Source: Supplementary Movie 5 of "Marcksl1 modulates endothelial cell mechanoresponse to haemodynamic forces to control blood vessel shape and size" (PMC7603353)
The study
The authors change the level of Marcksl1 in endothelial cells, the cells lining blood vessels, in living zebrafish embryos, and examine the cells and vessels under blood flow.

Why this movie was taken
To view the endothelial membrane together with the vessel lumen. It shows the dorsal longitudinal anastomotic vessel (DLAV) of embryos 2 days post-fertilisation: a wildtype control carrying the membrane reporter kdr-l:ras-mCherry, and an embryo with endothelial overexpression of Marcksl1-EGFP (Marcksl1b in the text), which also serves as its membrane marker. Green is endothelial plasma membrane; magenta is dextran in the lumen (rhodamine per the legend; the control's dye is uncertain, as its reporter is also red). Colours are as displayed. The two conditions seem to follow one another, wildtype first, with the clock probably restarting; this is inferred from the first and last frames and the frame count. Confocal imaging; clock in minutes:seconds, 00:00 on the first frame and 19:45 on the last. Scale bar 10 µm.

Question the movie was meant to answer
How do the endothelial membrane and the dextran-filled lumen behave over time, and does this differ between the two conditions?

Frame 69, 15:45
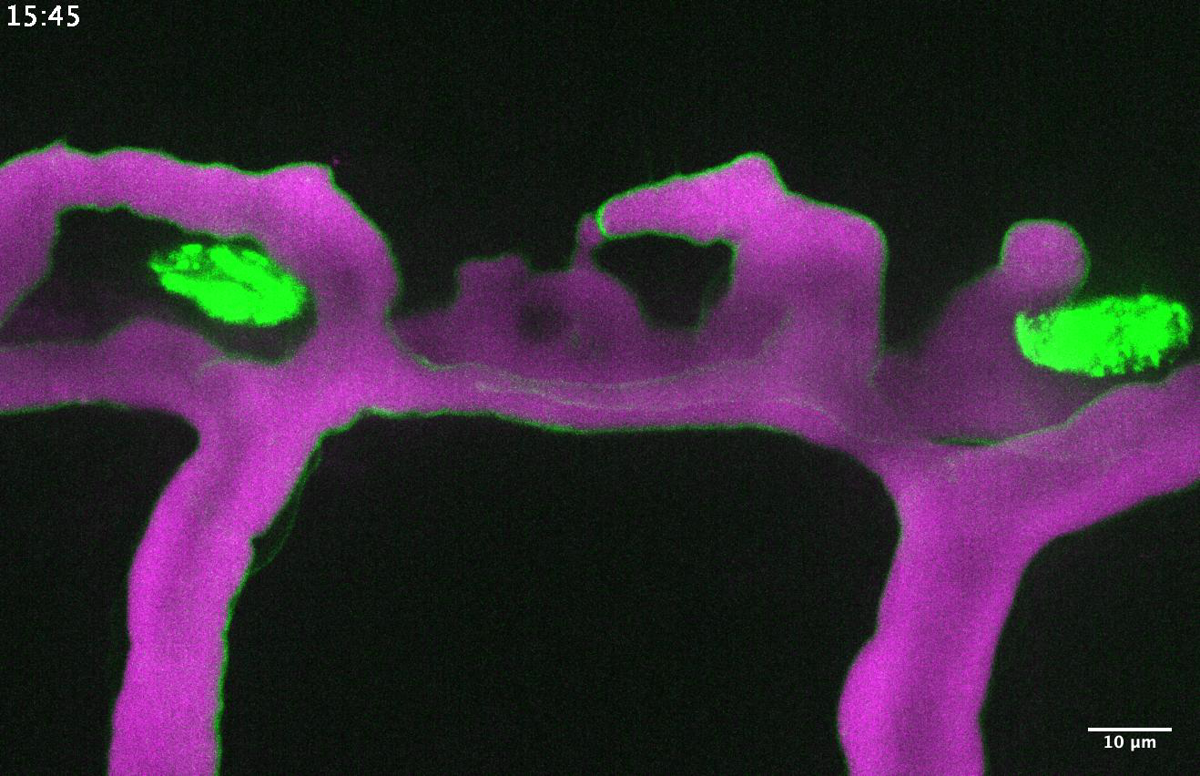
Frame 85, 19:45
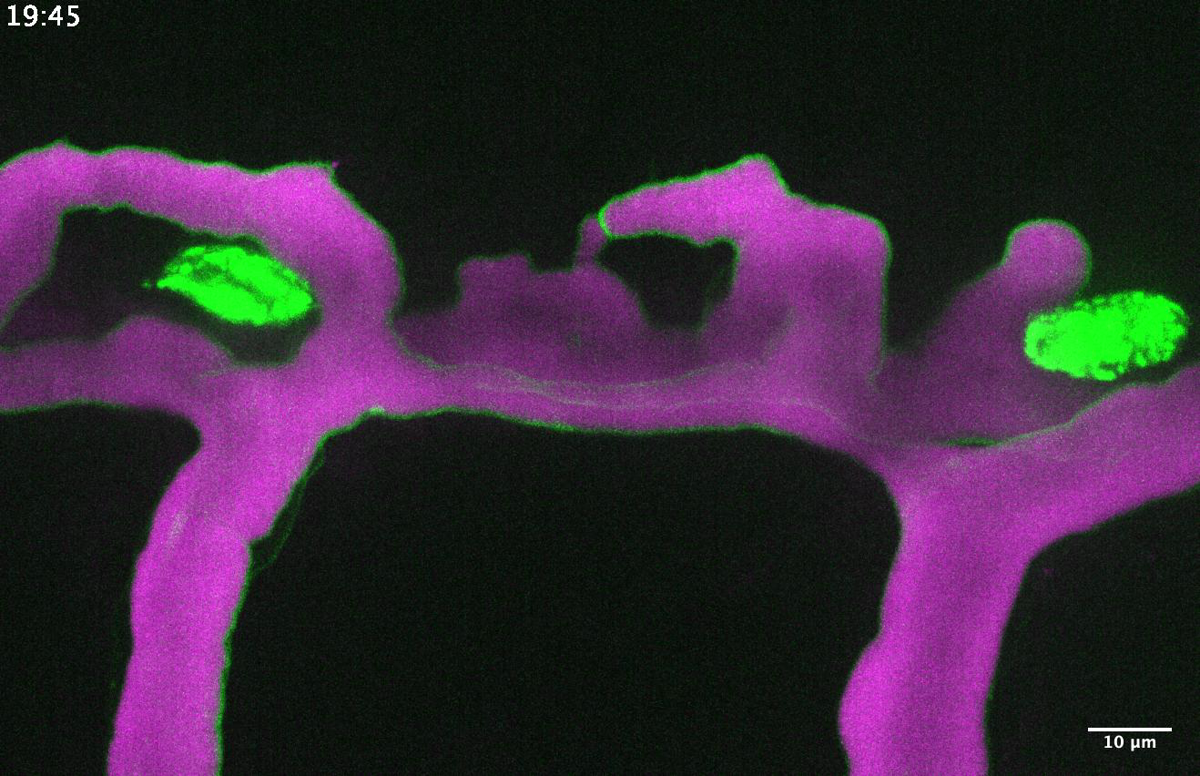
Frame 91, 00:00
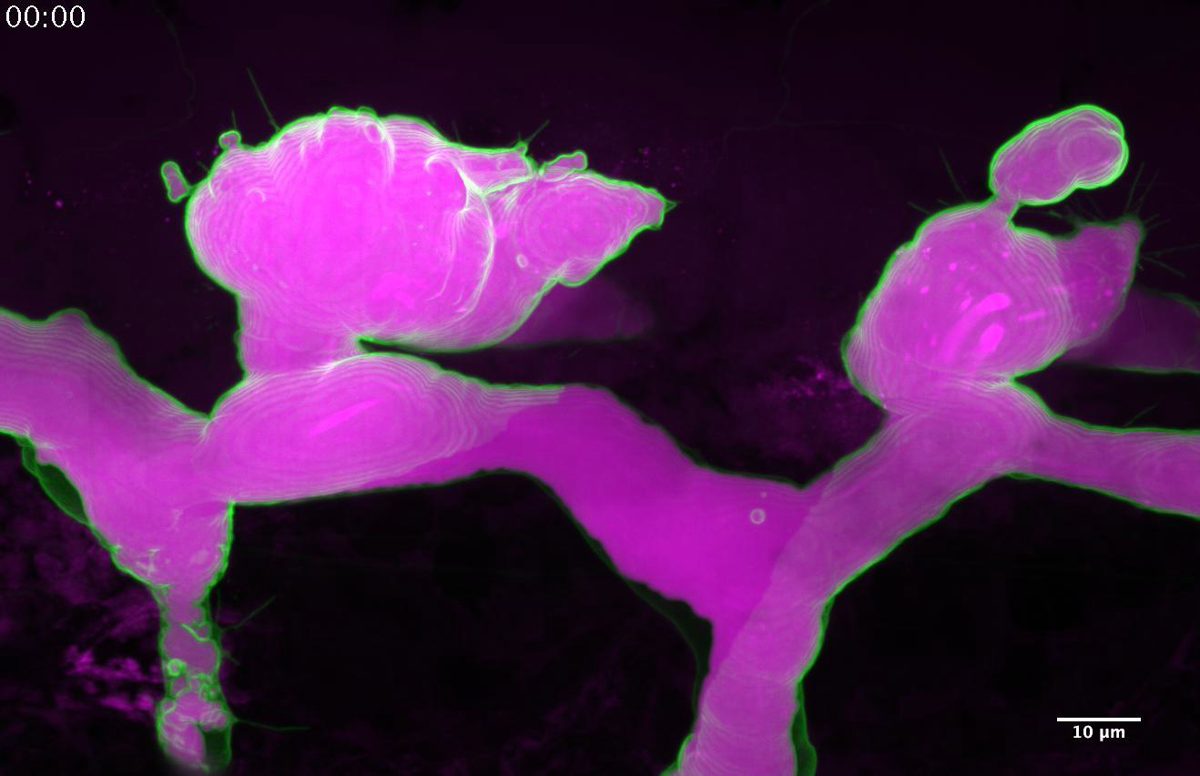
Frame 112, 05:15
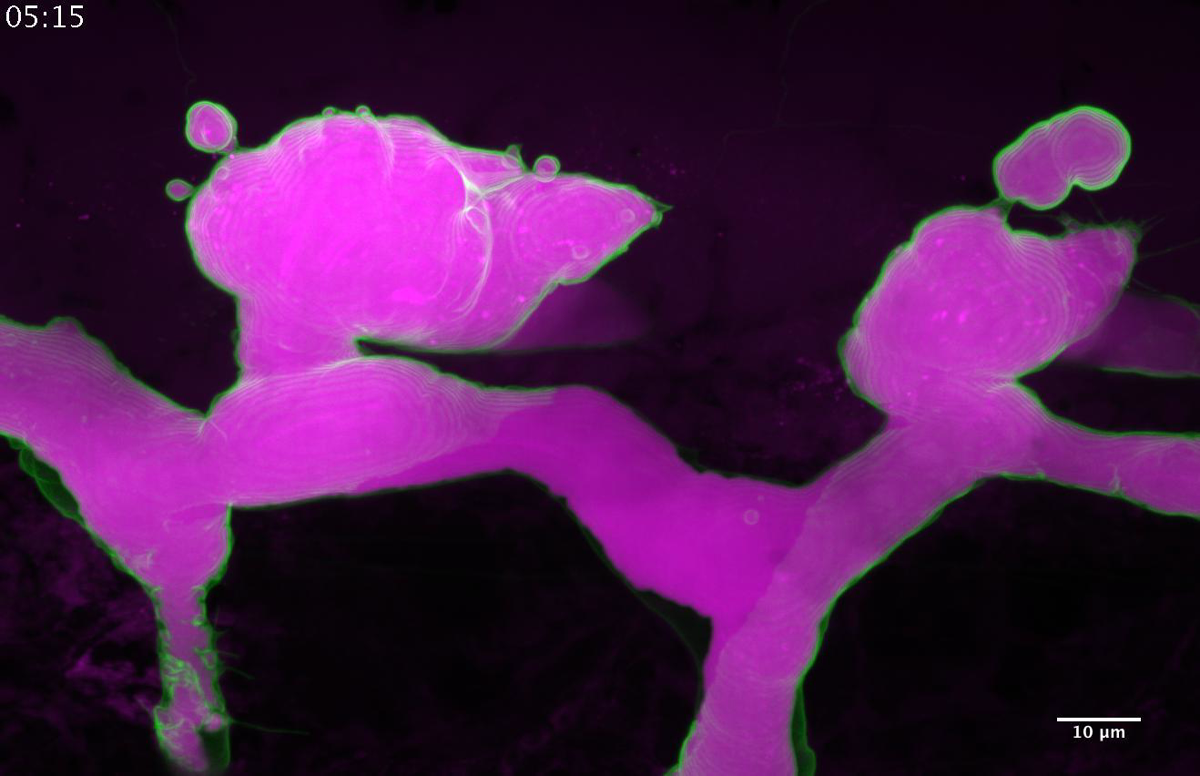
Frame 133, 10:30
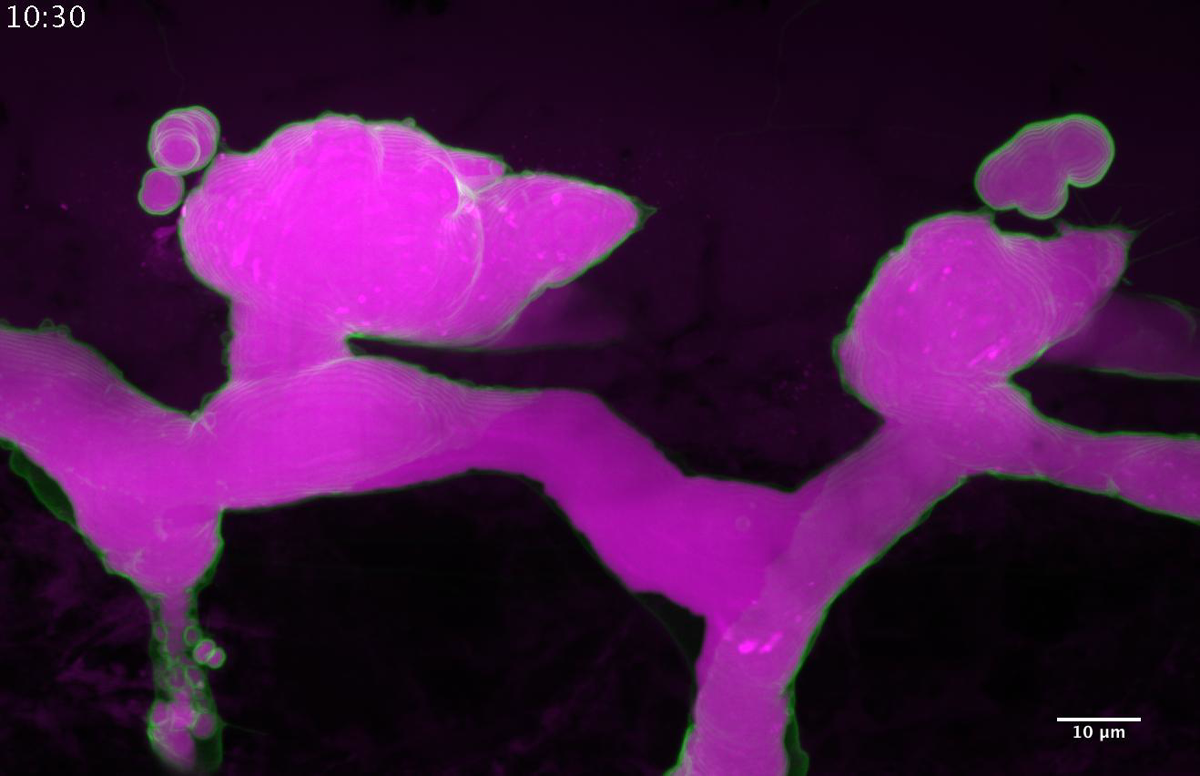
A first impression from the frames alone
Bulb renews itself from the tip in two successive cycles. Frames: a new rounded lobe forms at the distal end by about 01:00 and again by about 03:00. Each time the older proximal lobe shrinks and the constriction between them shifts toward the base. Cycling ends by about 05:00, when the stalk is no longer visibly dextran-filled. Known: ordinary blebs expand, rebuild a cortex and retract toward their base. Inference: an older, contractile cortex squeezes luminal fluid into a new, weak tip, so the bleb advances by peristalsis-like self-renewal. Blood pressure alone would not obviously empty the proximal lobe.

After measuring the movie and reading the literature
Vessel bubble twice rebuilds itself from its tip
One plasma-filled bubble hanging by a stalk from a zebrafish vessel twice pushed out a fresh lobe at its far end while its older lobe shrank away at the stalk; what drives this is not tested in the movie, though actin seen in similar bubbles suggests the older wall squeezes fluid into a weak tip.

The cause of this behaviour is untested here: the movie has no actin or myosin marker, and nobody stopped the heart, blocked myosin or cut the stalk of such a bulb. What is seen is clear. In one bulb of one Marcksl1 embryo, two of two complete cycles run from tip to stalk. Small buds swell into a round lobe, and the bright ring between new and old lobes slides to the stalk until the old lobe has gone. The rings travel from 17.1 to 4.9 um and from 13.6 to 4.6 um on the axis, slowing from about 6.5 to about 3 um/min. Nested slice contours and growth from small buds argue against rotation or overlap.

Estimated volumes are reciprocal: old lobe 829 to 26 um3 as the new goes 10 to 667, then 526 to 33 against 168 to 822. The total is not constant (693-906). About 150 um3 is lost in the first cycle and a similar amount gained in the second, so some plasma may pass the stalk, or the estimate is loose. The stalk later looks empty, and bulb dextran fades faster after about frame 109. Yet the bulb was already fading faster than the vessel, and measured neck width never fell below 3.6 um. Closure is suggested only.

Movie 4 offers the best clue to force. One thread-stalked bulb makes about eight similar transitions by eye, leaving Lifeact-bright remnants at the stalk. Stalk-side Lifeact exceeds distal in 98% of 106 frames, but these include frames after cycling stopped, and one old-versus-new lobe comparison was nearly equal (28 vs 26). Movies 6 and 10 share the polarity without a measured sweep; Movie 7 shows no clear sweep. An actin-coated older lobe squeezing fluid into a weak tip fits best, at about 65%. Blood pressure with a weak tip, or passive peeling, remain open; low flow does suppress blebbing in 7 of 8 embryos.

The paper already reports secondary blebs where actin is low (27 of 100) and retraction after actomyosin reassembly. It uses this movie for plasma filling. Germ cells are known to inflate blebs at constant volume while retracting elsewhere. What is left as new, in the parts I read, is serial renewal with near-complete emptying of the old lobe, in trapped plasma. Next: myosin, actin and dextran at 1-2 s in true stacks, with stalk ablation; cycling after ablation would show independence from blood pressure.

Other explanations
1. Blood pressure inflating a weak tip, with no active squeeze (15%). For: stalk dextran-filled during both sweeps; total volume rises in sweep 2; low flow suppresses blebs. Against: the old lobe nearly empties while next to the pressurised sac; Movie 4 cycles on a thread-like stalk, patency unresolved; a Movie 10 bleb keeps bare distal lobes early in 4X tricaine, but it formed when flow may not have fallen fully, so this is weak.
2. Passive peeling or sliding of an old cortex, or surface-tension transfer (15%). For: nothing here measures force. Against, weakly: simple surface-tension transfer should speed up as the old lobe shrinks, yet both rings slowed; drag could also slow them.
3. Rotation or two blebs swapping in projection (<5%). Against: continuous ring travel, nested contours, growth from small buds. Original z-stacks are unavailable.
4. Phototoxic or dying bulb: affects meaning, not existence; not testable, since bleaching and later arrest are compatible with it.

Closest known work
Nearest opened: PMC7603353 (source; opened in part). Same blebs; reports secondary blebs at low actin and actomyosin-led retraction. Left as new: successive complete tip-to-stalk sweeps with near-complete emptying of the old lobe.
PMC6391022 (opened, passages): zebrafish germ cells inflate blebs at constant cell volume while other parts retract. Same transfer logic; differs in moving cytoplasm of a whole cell, not plasma in a vessel outpouching.
PMC4328143 (opened, passages): stable-bleb cells with contractility gradient, rearward cortical flow and belt-like constriction. Same polarity; steady rather than cyclic.
PMC9944300 and PMC4632591: search openings only, not opened; models of inverse blebs/giant vacuoles and of bleb retraction.

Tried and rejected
The bulb mask failed for frames 91-97, where the stalk joined it to the sac, so axis profiles were used. One script failed on an import. The neck-width measure does not isolate the stalk and did not show closure. The frame 74 Lifeact comparison showed almost no difference. Movie 7 gave no clean myosin sweep. My earlier reading that 3 of 4 movies repeat the finding was too wide: only Movie 4 repeats the renewal. Searches found no closer match, within an open-access, title-and-abstract search.

